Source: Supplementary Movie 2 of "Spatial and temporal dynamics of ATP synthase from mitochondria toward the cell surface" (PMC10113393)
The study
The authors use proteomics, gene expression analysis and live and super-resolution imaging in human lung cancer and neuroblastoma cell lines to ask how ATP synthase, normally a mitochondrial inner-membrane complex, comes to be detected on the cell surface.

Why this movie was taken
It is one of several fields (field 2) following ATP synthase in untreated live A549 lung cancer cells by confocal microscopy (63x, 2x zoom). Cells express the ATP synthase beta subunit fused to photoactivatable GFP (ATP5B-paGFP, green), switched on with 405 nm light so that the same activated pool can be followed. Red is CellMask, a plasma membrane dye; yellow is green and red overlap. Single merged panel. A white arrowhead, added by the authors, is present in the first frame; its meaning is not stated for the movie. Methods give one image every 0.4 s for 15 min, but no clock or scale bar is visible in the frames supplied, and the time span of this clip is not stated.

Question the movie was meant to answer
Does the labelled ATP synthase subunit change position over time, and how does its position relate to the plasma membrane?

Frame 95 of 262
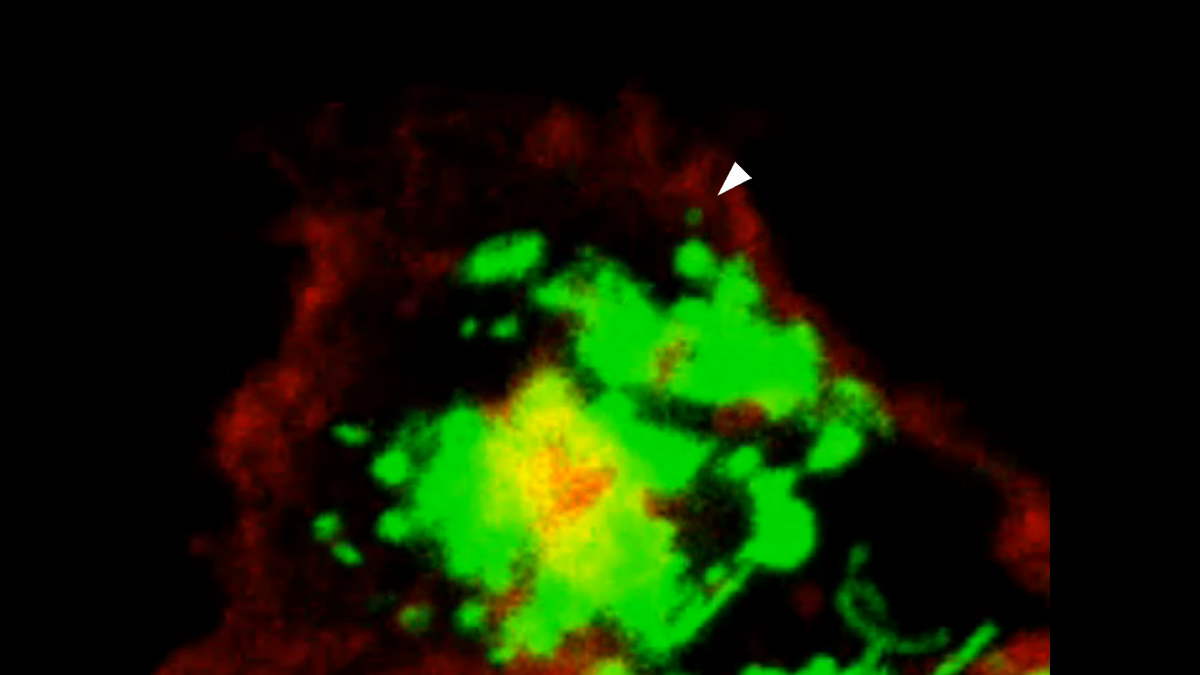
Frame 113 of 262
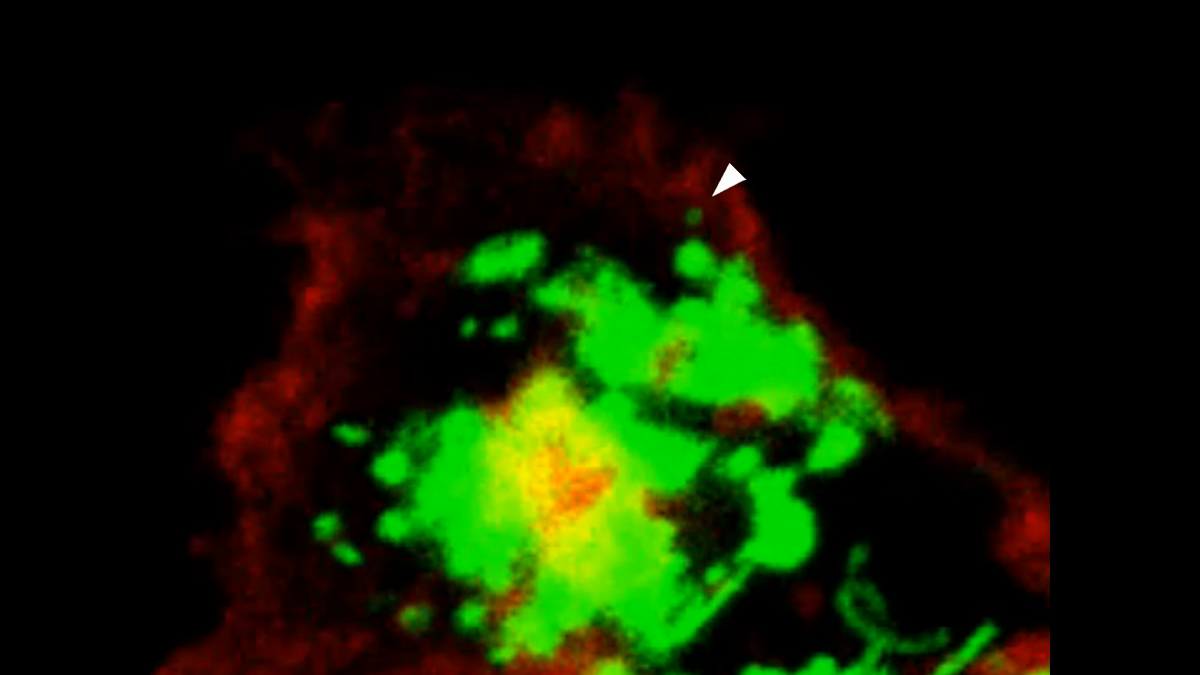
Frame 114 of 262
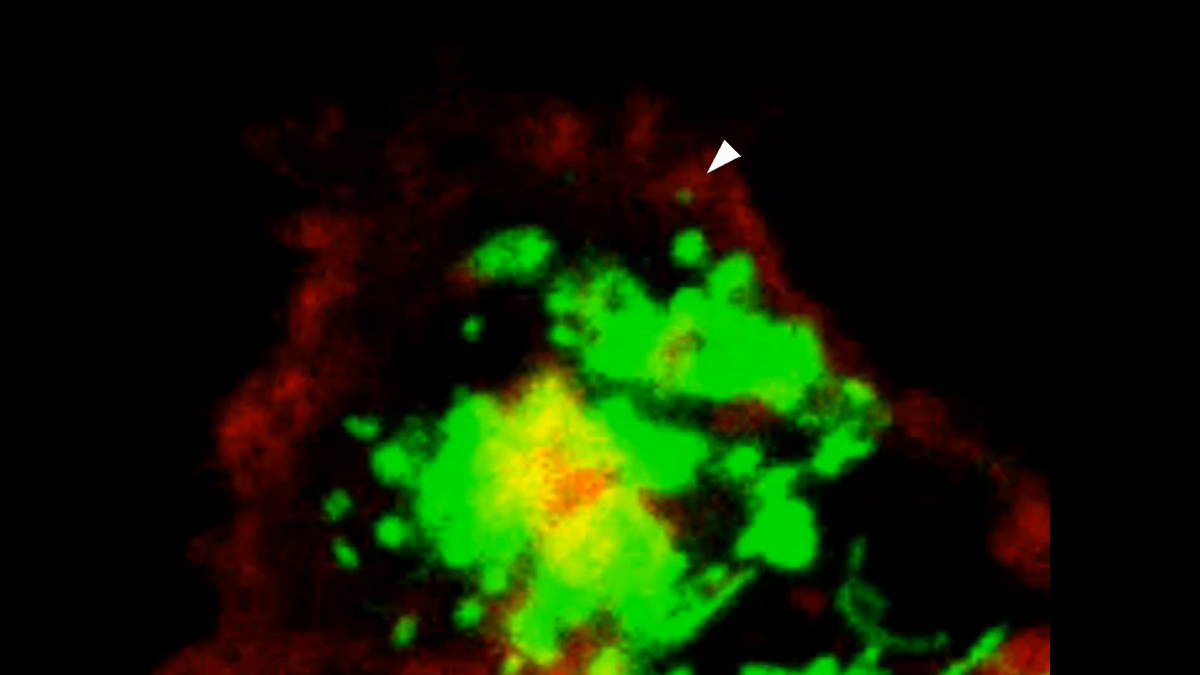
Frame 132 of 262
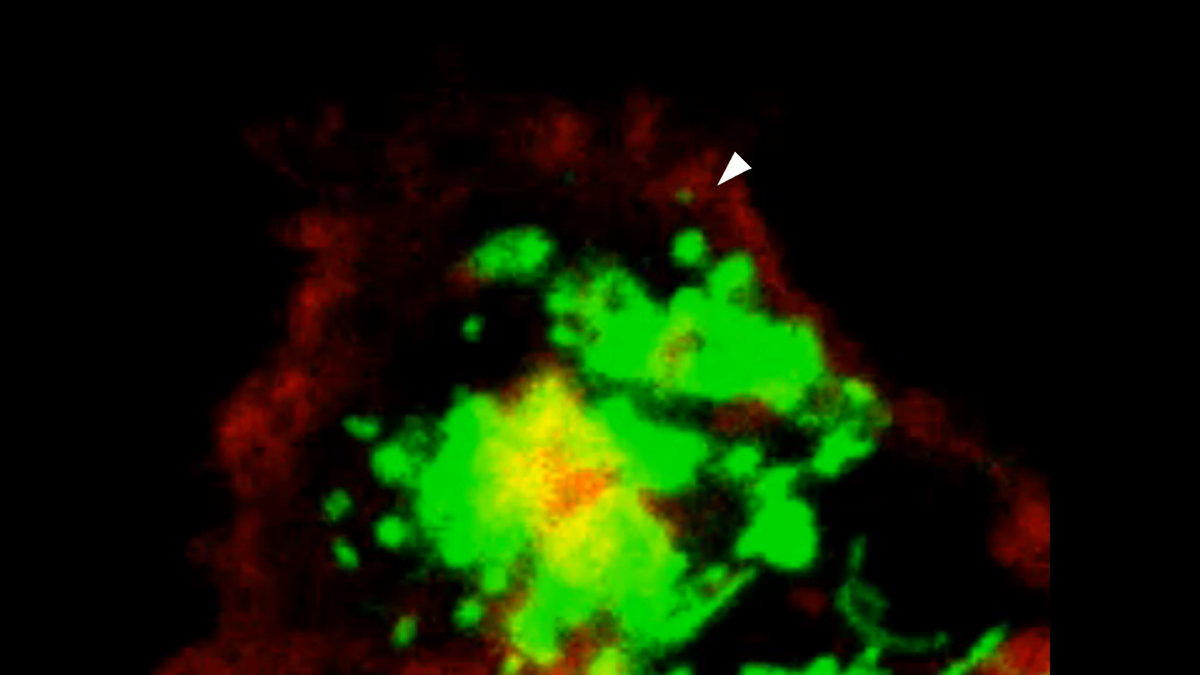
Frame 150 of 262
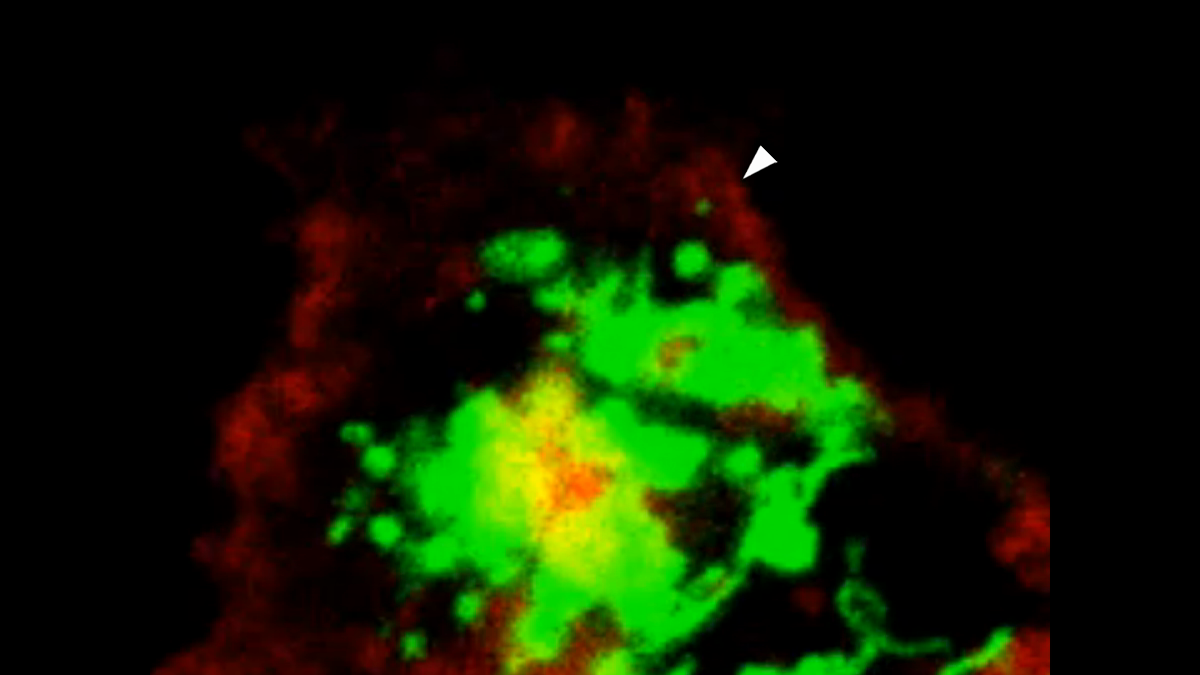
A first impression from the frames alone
A compact ATP5B-positive body leaves its lobe and roams the CellMask-stained margin without spreading or merging. Seen: the dot separates from its rounded neighbour, moves outward over several images (frames 114-183), then shifts along, back into and across the margin while staying compact (frames 194-261). The neighbour stays behind. Known: an organelle inserting its membrane into the plasma membrane would be expected to lose its compact shape or spread. Inference: this may be a very small mitochondrion or mitochondria-derived carrier waiting or moving beneath the surface. Hovering without merging would be a distinct step between delivery and exposure. Identity across skipped time is assumed, and some late steps look shared with other small bodies.

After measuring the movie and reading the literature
A small mitochondrial dot wanders near cell edge
In one cell, one tiny dot carrying an ATP synthase subunit separates from a larger labelled lobe, moves towards the cell edge and stays compact there for about five images, but nothing shows that it touched the surface membrane or was waiting to fuse with it.

The tests that a waiting step needs cannot be run here: there is no depth, no membrane-contact measure, no mitochondrial marker in this movie and no later fusion. What follows concerns one dot in one cell.

The clip contains 14 separate images. Fig. 1e places images 6, 8 and 10 at 260, 268 and 276 s, so spacing is probably 4 s, not 0.4 s, and the claimed excursion is nine images over about 32 s.

Seen: a small knob touches a rounded lobe at first. A gap is visible by frame 65, and the joining green is at background from image 7. The dot moves about 1.4 um outward over images 6-10, then covers about 1.5 um of path over images 10-14 with almost no net gain. It stays compact in all eight images from image 7. A synthetic control shows that blurring by 0.15 um would have been measured in all five late images. Red structures shift by at most 6 px, so drift is not the cause. Not seen: any crossing of the margin. The dot remains about 0.6-1 um inside the stain edge.

Evidence cuts both ways on 'without merging'. The confocal fusion assay runs over 135 s and includes membrane-near mitochondria that do not fall, so some 16 s is short. Yet TIRF candidates in Supplementary Fig. 5 vanish within seconds, so absence of spread has some weight that this dot did not fuse then. Neither shows that it was waiting. A second dot farther from the flank also stays compact and shares the last jump, so the motion is not peculiar to the margin.

I favour a small mitochondrion or fragment moving in peripheral cytoplasm; its speed fits published small tumour-cell mitochondria. Identity is inferred: the colocalisation quoted as 98% has plotted values down to about 0.65, so a mitochondria-derived vesicle stays possible.

Movie 3, another cell, has one dot that stays beside the membrane through 55 images while its signal drops about fivefold and recovers. Focus is the simplest cause. Movie 1 is the same cell as Movie 2 and adds nothing independent.

The source paper already shows this dot in Fig. 1e, as colocalisation, and stops before the last four images. Those images, and the remark that the dot stays compact, are all that is left as new. It is a modest case of ordinary organelle motion.

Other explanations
1) A distinct waiting step beneath the membrane: about 5%. Needs axial position, contact, and a later fusion; none available. Against: 0.6-1 um inside the stain edge, no fusion seen, a second non-flank dot behaves alike. For: no spread although 0.15 um would be measurable; Movie 3 dot lingers.
2) Mitochondria-derived vesicle: about 12%. For: near the optical limit, starts touching a lobe, colocalisation not complete. Against: no marker; size cannot discriminate.
3) Different dots changing focus in at least one step: about 10%. For: steps up to 27 px with 4 s gaps, a second dot present. Against: one dot of this brightness near the arrow in each image; the second is two to three times dimmer.
4) Drift or local flow: red moves at most 6 px, so not the outward move; flow could explain the last shared jump.
5) Already fused or outside: under 3%.
Items 2 and 3 can overlap with others, so figures need not sum to 100.

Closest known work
Nearest, opened: PMC10113393 (source), Fig. 1e shows this same dot and Fig. 1f the Movie 3 dot; it reads proximity as delivery. Left as new: only the four later images with no net gain, and the remark that the dot stays compact.
Opened in passages: PMC5187409, small tumour-cell mitochondria move at up to 0.25 um/s and reach the cortical cytoskeleton via KIF5B/Miro; same motion, no membrane dye or ATP synthase question.
Not opened, abstract openings only: PMC10272197 (ectopic ATP synthase and vesicle secretion), PMC4713473 (budding of outer-membrane vesicles in plants), PMC2912852 (ATP synthase redistribution within mitochondria).
Four searches gave no hovering pre-fusion mitochondrion in mammalian cells; they cover open titles and abstracts only.

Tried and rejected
Tests the waiting claim needs and that cannot be run here: depth (z-stack or TIRF of this dot), outer-membrane and matrix markers, surface antibody, nocodazole, longer follow-up to fusion. Stage drift as cause: rejected. Movie 1 as replicate: rejected, same cell. Shared flow with the second dot: suggestive only. Pixel calibration from frames failed and the figure bar is unreadable. First Movie 3 track was repeated with another search window; the dip stayed, some values changed. Real fusion control: Movie 10 spots under the authors' arrows come and go, no clear spread seen, none measured; the synthetic blur replaces it for width only. Against my first reading: TIRF candidates vanish in seconds, so I withdraw 'uninformative' for the lack of spread; and plotted colocalisation is below 98% in several points.

